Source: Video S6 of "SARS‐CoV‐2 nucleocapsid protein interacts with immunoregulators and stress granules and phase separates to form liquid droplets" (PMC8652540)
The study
The authors look for human proteins that bind the viral nucleocapsid protein (NCAP) in A549 lung cancer cells, and test how NCAP behaves with RNA and with the stress-granule protein G3BP1, in cells and as purified protein.

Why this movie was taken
It belongs to the test-tube experiments; there are no cells. Purified GFP-NCAP (green) and RFP-G3BP1 (red), made in bacteria, were each mixed with total RNA from arsenite-treated A549 cells to form droplets; the two droplet samples were then combined. Yellow or orange means both signals at the same pixel. A drop of sample lay in a glass-bottom dish. Single merged panel. Droplet movies were taken every 0.5 s for 5 or 20 min; which applies here is not stated, and there is no printed clock or scale bar.

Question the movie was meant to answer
How are the two proteins distributed among the droplets after mixing, and how do the droplets behave over time?

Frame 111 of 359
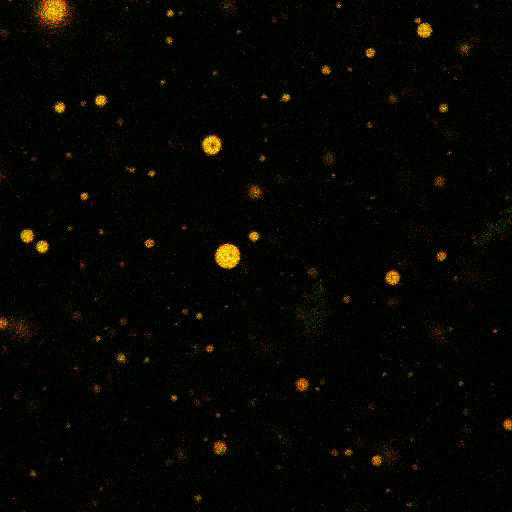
This is a cell-free system in which two RNA-binding proteins condense with RNA from stressed A549 cells. From other work, NCAP pairs folded RNA-binding and dimerization domains with disordered, positively charged stretches, while G3BP1 dimerizes through its NTF2-like domain and binds RNA through its RRM and RGG regions. Each can therefore crosslink many RNA strands into a dense liquid, and a short NCAP motif can dock on G3BP1's NTF2-like domain (PMC11044841). Because the two droplet populations were made separately, combining them tests whether they stay apart, layer or blend.

At this point the proteins already share droplets: nearly every clear droplet carries both GFP-NCAP and RFP-G3BP1, and the largest clear one holds them throughout, with no core and shell. The second-largest has a dim centre, where NCAP falls to about 0.6 of its level in the surrounding ring and G3BP1 to about 0.8; it may be a small vacuole. Circular outlines suggest surface tension acting on a fluid. Blurred droplets lean toward G3BP1, perhaps through focal depth, and G3BP1 signal clips in the brightest droplets, which makes them look more balanced, so real differences in ratio are hard to judge. Two faint patches lean toward NCAP: a diffuse haze and, near the far side, a chain of beads that looks like loosely assembled condensate. The dark surroundings suggest that most labelled protein is condensed. Mixing happened before this frame, so it cannot show whether fusion or molecular exchange through solution brought the proteins together.

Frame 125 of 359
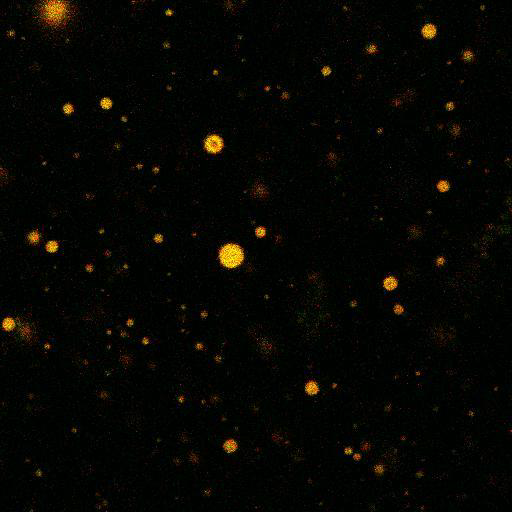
The mixed droplets stay separate and keep both proteins. I see no clear fusion: even the close pair of mid-sized droplets on one side drifts along together without merging, so proximity alone does not make them coalesce over this interval. Most medium and small droplets shift, many in the same direction, probably by slow flow plus Brownian motion. The two largest move less than half as far as that pair, perhaps through greater drag, contact with the glass or a slower layer of flow. Several small droplets brighten or fade as they cross the focal plane, which need not mean growth or dissolution.

The two NCAP-leaning patches behave differently. The diffuse haze loses most of its excess NCAP signal, so it is leaving focus or dispersing. The bead chain near the far side keeps its shape and shifts less than most droplets around it, which suggests a loose, connected aggregate, perhaps touching a surface. The second-largest droplet keeps its dim centre, low in both proteins but lower in NCAP, partly because the G3BP1 signal around it is clipped; a small vacuole is likelier than noise, though a focal effect is possible. The G3BP1 lean of some small droplets flickers between frames, so it is weak evidence of incomplete mixing.

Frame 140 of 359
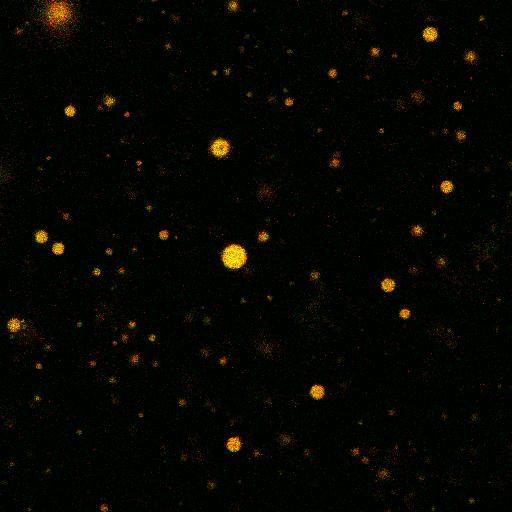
The condensates remain stable, separate, two-protein droplets. None clearly fuses, and the largest keeps its size, so coarsening is too slow to see here. The close mid-sized pair and a smaller pair elsewhere each travel together without closing their gaps. They may lie at different depths, or collisions may simply be rare in so sparse a suspension.

Most clear droplets shift roughly the same way, consistent with weak flow, but at least one mid-sized droplet moves slightly backward, as local flow or Brownian motion would allow. The second-largest now moves as far as smaller ones, so it is not held by the glass; the largest still lags.

The second-largest's dim centre travels with it, while the largest stays evenly filled. That favours a real pocket low in both NCAP and G3BP1, probably a vacuole of dilute solution or unlabelled RNA, over a focal effect. RNA-protein condensates elsewhere can become hollow as their RNA content rises (PMC8894376), but this pocket's origin is not shown.

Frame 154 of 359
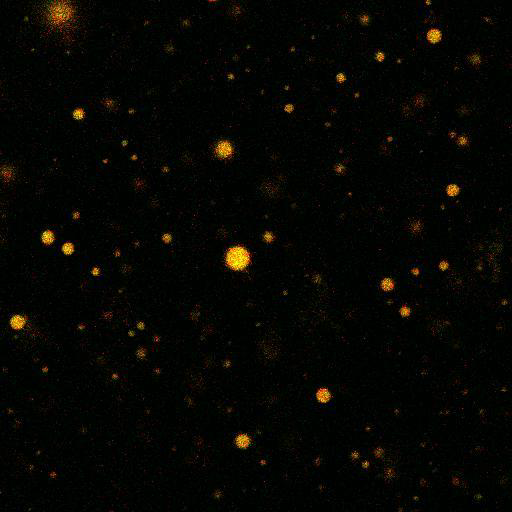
The shared NCAP and G3BP1 droplets remain dispersed and mostly mobile, with no fusion. The close mid-sized pair, which had travelled together, now separates slightly as its inner member moves farther along. That argues against the two being stuck together: they were probably carried by the same weak flow, with Brownian motion now pulling them apart. Another neighbouring pair barely moves, so flow, depth or glass contact probably varies between droplets. The largest no longer lags: it moves about as far as the second-largest, so it is not firmly anchored.

The second-largest droplet loses its dim centre late in the interval, as its rim softens and its bright disc shrinks. A section sliding from the droplet's middle toward its cap would do all three, because it would miss an internal pocket, so a vacuole remains plausible even though one closing or emptying is not excluded. Smaller droplets fading to blur or sharpening likewise suggest vertical movement rather than dissolution or growth. Both proteins remain shared, with no sign of separating.

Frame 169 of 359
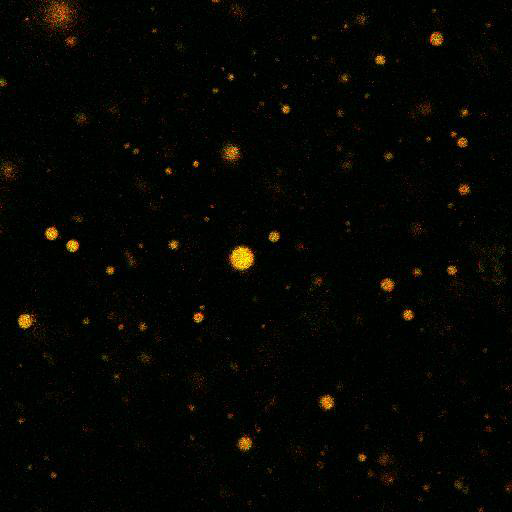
Two small NCAP-G3BP1 droplets coalesce, the first convincing fusion in these notes. They start clearly separate in the cluster below the mid-sized pair, close up and touch, then within a frame or two become one elongated body that is nearly round about five frames later. Fluid droplets fuse this way as surface tension shrinks their shared surface. NCAP and G3BP1 change shape together, and the merged disc is about as large as expected if the two volumes add. One droplet passing over the other would not be expected to round up in this way, although the merged droplet dims by the end of the interval as it leaves focus. The mid-sized pair stays unmerged.

Elsewhere, vertical movement rather than dissolution or growth probably explains the changes: one clear droplet on the left fades steadily to a blur, while a blurred one nearer the centre sharpens into a bright disc. The second-largest blurs further, favouring the depth explanation for its lost dim centre and leaving the vacuole unconfirmed. Drift remains mostly in one direction but unequal; the largest moves about as far as a typical droplet, and some smaller ones travel about twice as far. NCAP and G3BP1 still share the droplets, without sorting into separate phases.

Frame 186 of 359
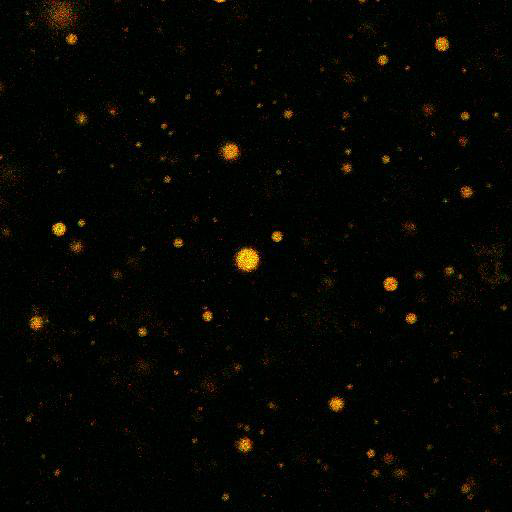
The shared NCAP-G3BP1 droplets stay dispersed, and I see no new fusion. The droplet formed by the earlier merger supports that reading: after dimming, it sharpens again as a single round body instead of splitting back into two. The mid-sized pair is still unmerged: its members keep about the same gap but shift relative to each other, and the lower one blurs abruptly at the end, so it has probably moved in depth rather than dissolved. A small neighbour above them sharpens at the same time. A tiny droplet beside another small one lower down flickers in and out of view without clearly merging, so close approach is still not enough for fusion.

The second-largest droplet regains a somewhat crisper outline, evenly filled with both proteins. Its disc is still about a quarter narrower than when the dim centre showed, so the section probably cuts its cap and would miss a central pocket; this neither supports nor weakens the vacuole. Drift stays uneven: some mid-sized droplets move about twice as far as the largest, while a few barely move, which suggests that local flow, depth or surface contact differs. Neither protein visibly separates from the other.

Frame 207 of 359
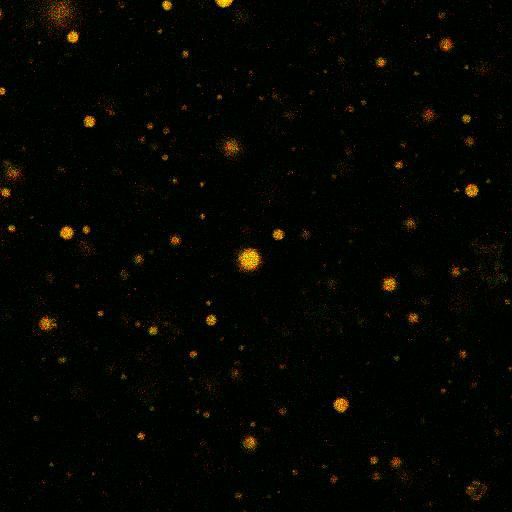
The shared NCAP-G3BP1 droplets remain a stable suspension, and I see no new fusion; the merged droplet stays single and round. The lower member of the mid-sized pair supports my depth reading: it first regains a sharper outline beside its partner, then fades gradually to a faint haze. Such a reversal fits bobbing through the optical section better than dissolution. Its partner and their small neighbour stay separate, their gap narrowing only slightly.

Nearby, a droplet that seems to appear partway through grows out of a faint blur, so it probably rose or sank into focus rather than nucleating. The second-largest droplet softens and dims again with its disc still narrow, so a central pocket would lie outside the section and the vacuole cannot be tested here.

The largest droplet's disc narrows by about a tenth while its edge softens and its NCAP signal dips. It too is probably being cut farther from its middle, so true shrinkage, or ripening at its neighbours' expense, cannot be read from its outline. Drift still carries most droplets the same way at unequal rates, bringing new ones in at the edges; these also contain both proteins.

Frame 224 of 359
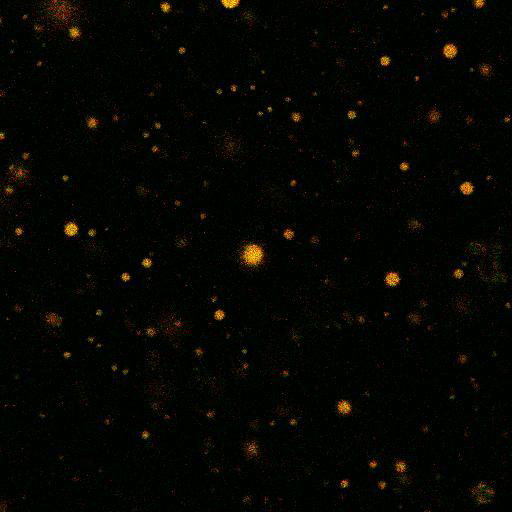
The mixture remains a suspension of separate droplets that hold both NCAP and G3BP1, with no clear fusion. Two small droplets between the largest and the remaining member of the mid-sized pair sharpen together as a neighbour on the largest droplet's side blurs away. Neither two-droplet group closes its gap, so movement through the optical section again explains these changes better than growth or dissolution.

One refocusing droplet bears on composition: a G3BP1-leaning blur near the far edge becomes a crisp disc with a more balanced signal. Several blurred droplets still look G3BP1-rich, so part of that lean is probably a focal mismatch between the two fluorophores rather than a separate G3BP1 population.

Most droplets drift the same way at unequal rates, but one mid-sized droplet moves steadily backward, suggesting locally different flow or Brownian wandering. The irregular clump near the far side stays fixed as neighbours pass, so it probably sticks to the glass. It is a network of beads that holds both proteins, NCAP-leaning in parts, and a second, ring-like clump lies nearby; some condensate has therefore aggregated without rounding up. The largest still looks evenly mixed, but its disc narrows slightly and stays soft-edged, so its true size cannot be followed.

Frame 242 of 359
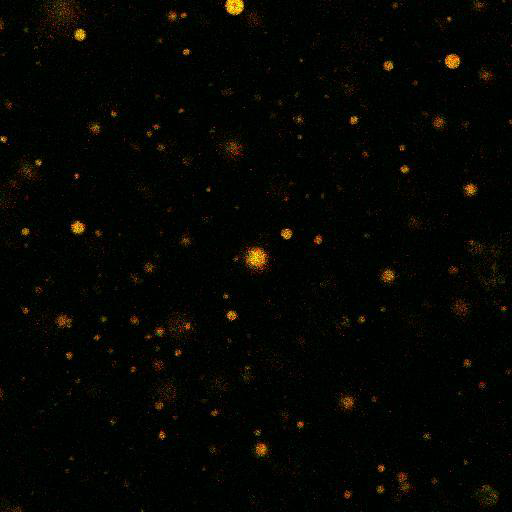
The NCAP-G3BP1 droplets remain separate and share both proteins, with no clear fusion. The pair of small droplets between the largest and its left-hand neighbour closes roughly a third of its gap while both members blur together. They have probably been carried nearer and out of focus by the same fluid motion, without touching. Below them, several small droplets emerge gradually from faint blurs, which again fits rising or sinking better than nucleation.

The largest droplet keeps its bright, mixed core but gains a faint G3BP1-leaning fringe as its edge softens. A real G3BP1 shell could look like this, but focal mismatch between the fluorophores is likelier. That mismatch may not explain everything, because a crisp droplet in the upper right still leans more toward G3BP1 than the equally crisp one at the top edge; modest compositional differences remain possible.

Droplets also travel in different directions across the field, and one mid-sized droplet creeps steadily backward, favouring uneven flow over Brownian wandering alone.

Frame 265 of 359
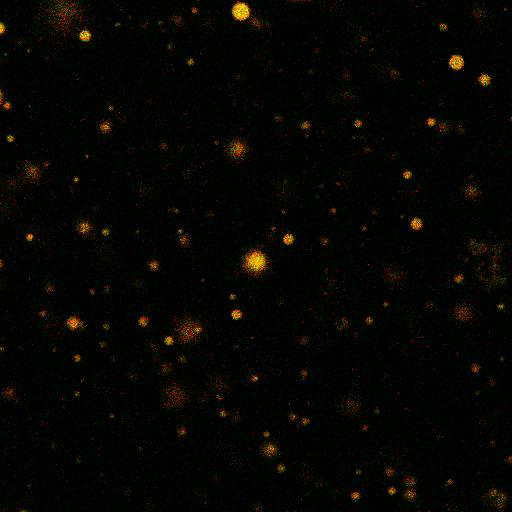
The NCAP-G3BP1 droplets remain a shared, unmerged suspension, and the possible compositional difference I raised earlier looks weaker but does not vanish. The crisp upper-right droplet becomes brighter and less G3BP1-leaning, its ratio falling about a tenth, yet it stays more G3BP1-leaning than the one at the top edge, where brighter G3BP1 signal is more often clipped. Its blurred G3BP1-leaning neighbour sharpens into a more mixed disc. Depth and clipping explain this more simply than rapid protein exchange, though exchange and a small real difference are not excluded.

Near the lower edge, two soft mid-sized droplets slide over each other into one elongated blur and then come apart, so they passed at different depths rather than fusing. Below the largest droplet, a small sharp droplet keeps its place over a broad, G3BP1-leaning haze as the two drift together. The haze grows brighter and more compact, so it is probably a large droplet approaching focus; the two most likely overlap at different depths. Just left of them, two small droplets move apart before one fades, which argues against fusion. A droplet over a second, lower haze also fades, and there absorption cannot be excluded. The largest shows no further change in its soft-edged disc.

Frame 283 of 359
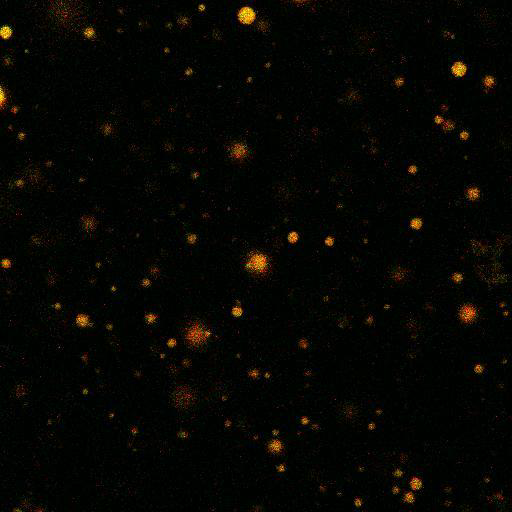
The NCAP-G3BP1 droplets remain a two-protein suspension, and one small pair just below the largest droplet now approaches contact. Its members steadily close roughly half their gap until they nearly touch, but both stay distinguishable. This is a candidate for fusion, though they could still be passing at different depths.

The largest droplet dims, and its signal shifts toward G3BP1 as its edge softens. Several mid-sized droplets to its right sharpen, so the loss probably reflects vertical movement rather than protein leaving. The broad haze below it brightens and tightens further, still leaning toward G3BP1, while the small droplet over it slides toward its edge and fades. That relative motion favours overlap at different depths, although gradual absorption is not excluded.

A second G3BP1-leaning haze, near the far side, condenses into a bright but soft-edged droplet that keeps its lean. Depth-dependent detection may explain this, but a truly G3BP1-richer droplet remains possible until it comes fully into focus.

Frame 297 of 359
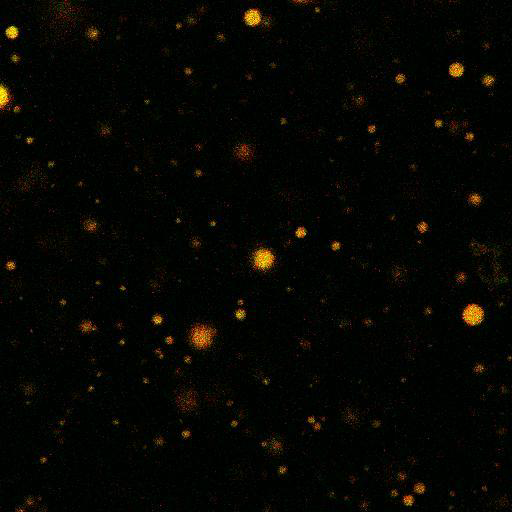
The droplet mixture keeps NCAP and G3BP1 together, and the far-side droplet I left open now gives a clearer answer. As its soft edge sharpens into a full disc, its G3BP1 lean gives way to a more balanced signal throughout, so it was probably just out of focus, not a G3BP1-richer droplet. The largest droplet likewise brightens and regains its balance, while a mid-sized one above it does the reverse, dimming to a G3BP1-leaning blur. Opposite changes at the same time fit movement through the optical section better than protein exchange.

The small pair below the largest moves apart again, with both members still distinct, which counts against the fusion I proposed. The haze lower down tightens into a large, soft-edged droplet that looks less G3BP1-rich as it nears focus. The small droplet over its edge fades to a faint nub on the rim; losing focus and being absorbed both remain possible.

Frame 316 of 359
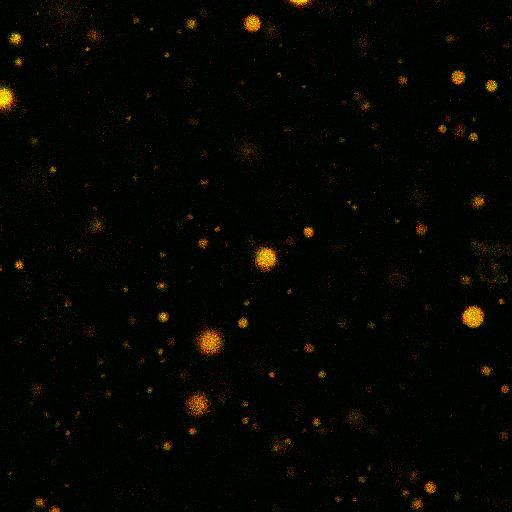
The shared NCAP-G3BP1 droplets remain separate, and the small pair below the largest droplet now rules itself out as a fusion: its gap widens by about half again, with both members still distinct.

The large, soft-edged droplet lower down tightens further, with a more balanced core and a G3BP1-leaning fringe. Below it, a second faint G3BP1-leaning haze gradually brightens into another soft disc, while the mid-sized droplet above the largest fades to a broad, dim haze. Large droplets arriving and leaving together could reflect settling of dense condensates through the optical section, though the direction of vertical motion cannot be read here, and earlier reversals suggest flow also contributes. The fringe still fits a focal mismatch better than a G3BP1 shell.

The faint nub on the first haze's rim disappears early in the interval as that rim brightens, and it does not come back, so absorption is still unresolved. Sideways drift differs by region. The central droplet's disc stays about the same width but soft-edged, so it is probably cut away from its middle and cannot show whether droplets coarsen.

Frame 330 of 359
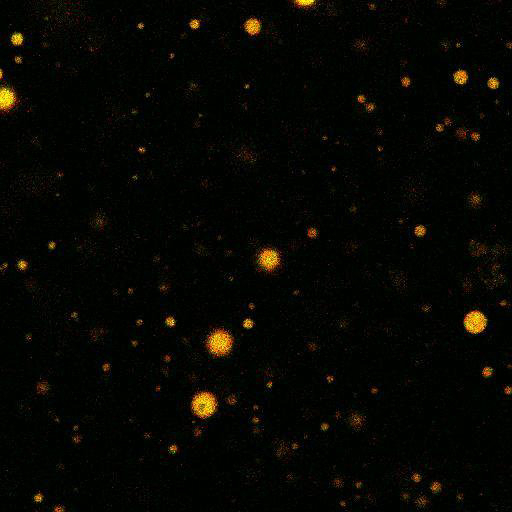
The two large droplets arriving below the central one now show that NCAP and G3BP1 are mixed right through them. Both brighten and sharpen, the upper one first. The lower one loses much of its G3BP1-leaning fringe as its outline becomes crisp, which supports a focal mismatch over a G3BP1 shell; the upper keeps a thin fringe on a still-soft edge. Both probably moved into the optical section, since protein exchange would be unlikely to track focus so closely.

Both arrivals now show wider discs than the central droplet, but that one is soft-edged and probably cut near its cap, so the widths do not rank their true sizes.

Late in the interval, the lower arrival shows a small dim spot near its centre, where NCAP falls to about 0.7 and G3BP1 to about 0.8 of the droplet's level. The evenly filled far-side droplet shows no dip this deep, so a vacuole poor in both proteins is likely. The two arrivals drift faster than the central droplet without approaching each other, and nearby small droplets also stay separate, so I see no clear fusion.

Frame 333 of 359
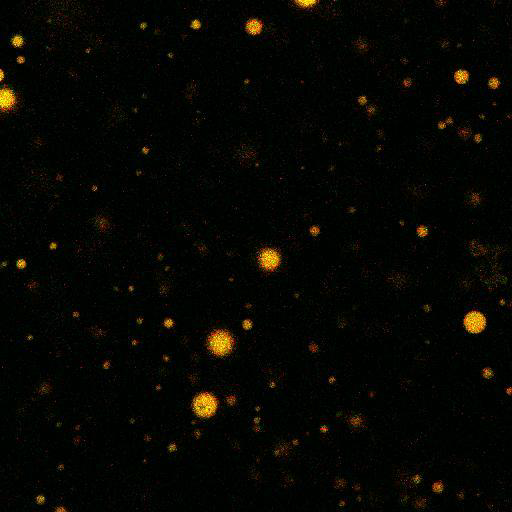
The NCAP-G3BP1 suspension barely changes over these few frames: the droplets keep their sizes and both proteins, and none visibly fuses. The dim spot inside the lower of the two large arrivals persists. It recurs below and to the left of the droplet's centre in each frame, at the same place in NCAP and G3BP1, with NCAP down to about 0.7 of the surrounding level, while the sharp large droplet near the far side stays evenly filled. A small pocket poor in both proteins, perhaps a vacuole of dilute solution or unlabelled RNA, is therefore much likelier than chance noise. The interval is too short to tell whether it lasts, and nothing shows how it formed.

The upper arrival keeps its soft, G3BP1-leaning fringe, so it has probably not come fully into focus. Small droplets creep in slightly different directions while the central one hardly moves, consistent with weak, uneven flow plus Brownian motion.

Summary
NCAP and G3BP1 each bind RNA at several sites and so can condense with it into dense droplets. Made separately and then combined, the two droplet populations already share both proteins in the first frame, and this persists to frame 333. If frames are 0.5 s apart, the notes (frames 111–333) span just under two minutes.

The droplets are round, as expected if surface tension shapes a fluid, and drift unevenly, probably through weak flow and Brownian motion. Fusion is rare but real: two small droplets touch, elongate and become nearly round at frames 162–168, and the product stays single. After the last note, another pair does the same at 335–345, and a third probably does at 338–348. Other pairs only pass: one nearly touches by 283 but separates by 316, and one overlaps at 244–252 and comes apart.

Most brightening and fading fits vertical movement: a far-side droplet becomes an evenly mixed disc by 297, and two large ones sharpen below the central droplet by 330–333. G3BP1-leaning blurs became more balanced as they came into focus, arguing against shells or a separate G3BP1 population.

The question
The movie answers much of it. NCAP and G3BP1 occupy the same droplets and mix throughout the sharp ones except in small pockets, without lasting layers or separate populations (frames 1, 111, 297 and 333). Small differences in ratio remain possible, because G3BP1 signal clips in the brightest droplets and blur favours G3BP1. An NCAP-rich haze with little G3BP1 signal (strongest near frame 85) argues that bleed-through does not create the sharing. Videos S4 and S5 show this same field in single channels, so they are not single-protein controls.

The droplets mostly stay dispersed, but those that fuse round up within roughly ten frames, so they behave as liquids on that scale. In Video S11 similar two-protein droplets merge and spread into irregular shapes. Internal mobility was not measured, and coarsening cannot be judged because large droplets leave their midplanes. Blending preceded the recording, so its route and speed are unseen.

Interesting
1. Small and large droplets share a similar protein balance although fusion is rare. Random early fusions should leave varied ratios, so the proteins may equilibrate through solution. Yet NCAP-RNA droplets elsewhere exchanged only about 12% in two minutes (PMC7820290), so vigorous early mixing is also possible. Confidence is low. Imaging from the moment of mixing, with single-droplet bleaching of each protein, would test this.

2. Several large droplets contain pockets poor in both proteins, deeper for NCAP: at least five in the biggest droplet at frame 1, one in another from about 84 to 145, and one at 326–350. They vanish as the section leaves a droplet's middle, as vacuoles would. Clipping partly hides the G3BP1 dip. Confidence is moderate to high that they are real, low on whether they hold dilute solution or RNA. Z-stacks with an RNA dye would tell.

3. A beaded clump near the far side stays nearly fixed from about frame 186 while droplets pass. It holds both proteins, NCAP-leaning in parts. Some condensate may have aggregated and stuck to glass. Confidence is moderate for attachment, low for cause. Imaging each protein alone on bare and passivated glass would test this.

